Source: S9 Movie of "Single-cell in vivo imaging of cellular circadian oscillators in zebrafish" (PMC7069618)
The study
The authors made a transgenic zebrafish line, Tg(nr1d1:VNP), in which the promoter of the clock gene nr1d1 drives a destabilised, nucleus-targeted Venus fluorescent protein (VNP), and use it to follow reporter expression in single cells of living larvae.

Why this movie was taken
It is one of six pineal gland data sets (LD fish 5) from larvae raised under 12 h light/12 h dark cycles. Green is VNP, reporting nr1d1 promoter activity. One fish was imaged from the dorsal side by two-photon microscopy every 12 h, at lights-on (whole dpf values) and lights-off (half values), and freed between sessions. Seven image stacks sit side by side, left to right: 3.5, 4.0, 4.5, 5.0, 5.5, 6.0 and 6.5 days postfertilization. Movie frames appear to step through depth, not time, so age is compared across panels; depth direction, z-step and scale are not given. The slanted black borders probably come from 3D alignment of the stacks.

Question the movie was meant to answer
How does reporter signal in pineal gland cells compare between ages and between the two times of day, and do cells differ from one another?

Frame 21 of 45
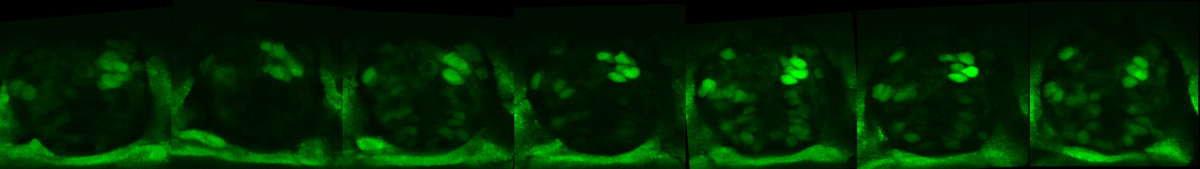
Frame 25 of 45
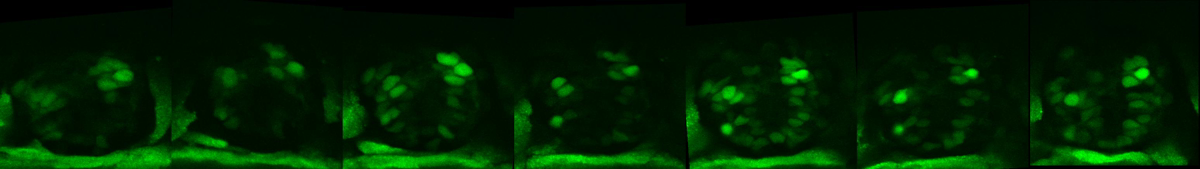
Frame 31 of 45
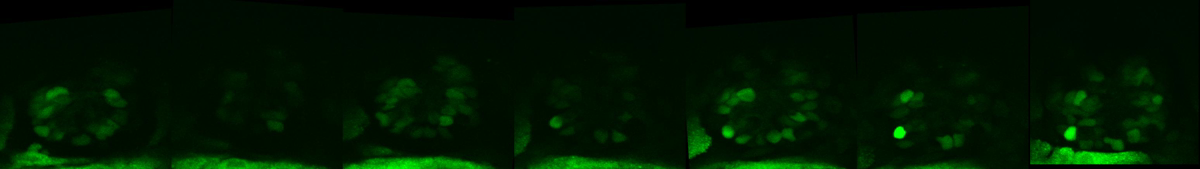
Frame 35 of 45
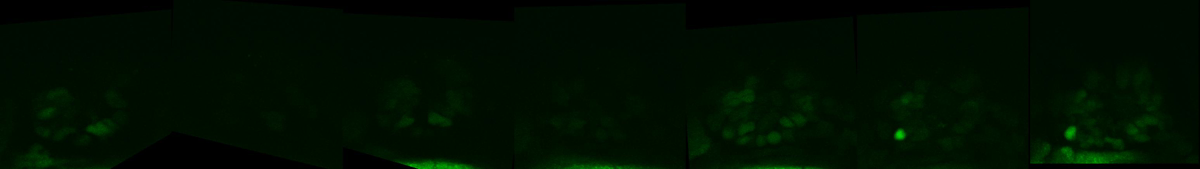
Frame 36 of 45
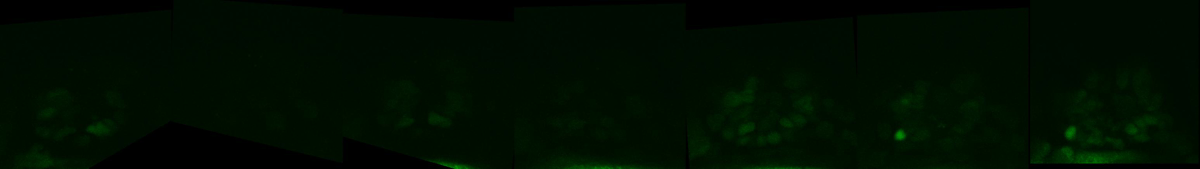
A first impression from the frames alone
One isolated deep cell becomes the strongest reporter at its depth within about a day. Seen: this position has no outstanding nucleus at 3.5 or 4.0 dpf and only a dimmer one at 4.5 dpf. A compact bright nucleus is present at 5.0 dpf, is brighter at 5.5, dominates the gland at 6.0 and still leads at 6.5 dpf. It is round among elongated neighbours, and those neighbours do not rise with it. Inference: a general rise in the gland does not explain such a local onset. The cell may be newly differentiated or newly arrived, a rare cell type, or a stressed or dying cell with condensed, bright contents. Saturation at 6.0 dpf hides its true level.

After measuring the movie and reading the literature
One deep pineal cell brightens steeply, not abruptly
In this one larva, a round pineal cell climbs over about two days to become one of the two brightest clock-gene reporter cells in the gland, without the usual dimming at lights-on; the paper already plots steep-rising cells, and looser matches occur in two of three other fish.

The pineal gland of a zebrafish larva is a small ball of mostly photoreceptors around a lumen. Each nucleus glows with nr1d1 promoter activity, and most are brighter at lights-off than at lights-on. The first reader noticed one round, deep nucleus that seems to appear near day 5 and then outshine the gland.

What cannot be tested comes first. The cell's identity is unknown: the movie has no marker, and the rod-marker movies opened show no usable red. A strict search for the same behaviour in three other fish came out negative, 0 of 39 linked cells. Linking is incomplete, so this limits the claim but does not prove the cell unique.

The nucleus itself is real, present in four successive panels and across many planes. Relative to nuclei at its depth it goes from 1.5-fold at 4.0 days to 2.2, 7.0, 4.4, 9.5 and 4.3-fold. It rises from 4.5 to 5.0 days, unclipped, while adjacent tissue falls. The absence of a dip at 6.0 days is not secure because of clipping.

Three parts of the description need correcting. The cell is already there at 4.0 days in a dim dawn stack, and a second, independent linking confirms the track from 4.0 to 6.5 days. It shares first place with a nucleus in the opposite cluster. And some dim neighbours rise steeply too in relative terms. It is the only one of 6 linked nuclei here that goes from low to bright.

Deep nuclei climbing to at least six-fold above their neighbours occur in fish 1 and 6 but not fish 4. Steep risers that meet the low-to-bright criterion occur once each in fish 1 and 6, and both dip.

The best explanation, an inference, is a resident cell at the steep end of the spread the paper already plots. Fig 3c shows steep traces, and the fitted values (A=0.34, B=0.07) lie within Figs 3e and 5d. Rod-like identity is possible, since rod-like cells rise to a plateau in Fig 3f. Against it, this cell is half a day to a day later, non-rod-like cells can also rise steeply, and high-baseline cells in Fig 4f still fall by late night.

A dying cell is unlikely: area is constant over at least 36 hours. Arrival from elsewhere is unlikely given the linked precursor and non-migratory photoreceptors. Late maturation stays open.

What remains new is one cell's position, shape and timing, so interest is low.

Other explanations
1. Late-maturing or newly born photoreceptor, about 20%, compatible with part of the above. For: rise later than the rod-like mean; strict match absent in 39 linked cells elsewhere; authors note a few possibly proliferating cells near 5 dpf. Against: reporter already present at 4.0-4.5 dpf. Known pineal opsin subtypes are present by 48-54 hpf. No birth-dating is possible here.
2. Newly arrived cell or identity swap across 12 h gaps, about 8%. For: only 6 of 20 nuclei link through; 3.5 dpf is ambiguous. Against: two linking methods agree from 4.0 dpf; pineal photoreceptors are described as non-migratory.
3. Dying, stressed or microglial cell, about 3%. For: roundness. Against: bright for at least 36 h at constant area.
4. Artefact of depth, alignment or display for the whole effect, about 4%. For: tilt, dim dawn stacks and clipping distort the size of the rise. Against: ratios to same-depth nuclei rise too.
5. Glia or projection neuron, about 5%. For: the authors allow some glia. Against: 94% aanat2 overlap.

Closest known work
PMC7069618 (opened; source, nearest): same behaviour type, rapid baseline rise with weak oscillation, more marked in rod-like cells; left over is only this one cell's depth, round shape and later timing. PMC6372210 (opened in passages): exorh+, red+ and parietopsin+ pineal photoreceptors, exorh+ before PT+ at 24-30 hpf; no clock reporter, embryonic ages. PMC4958332 (opened in passages): pineal rods, cones and projection neurons non-migratory; no clock reporter. PMC546037 (not opened, search abstract only): per3-luc larval rhythms in whole larvae.

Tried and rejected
Rod identity test with xops movies 1 and 3: not possible, red maximum 70 of 255 and mean below 1. Recurrence by strict linking: came out against, 0 of 3 fish and 0 of 39 cells, though linking is incomplete (6 of 20, 11 of 34, 14 of 46 and 14 of 34 nuclei present at 4.0 dpf). Greedy linking in a check merged some fish 1 tracks; those were not used. 3.5 dpf precursor left unresolved (x46,y113 or x43,y131). Shapes of merged nuclei (area above 200 px) not used. The earlier statement that neighbours do not rise was too broad: some dim ones do. A literature search for a bright non-oscillating or dying pineal cell found nothing closer.

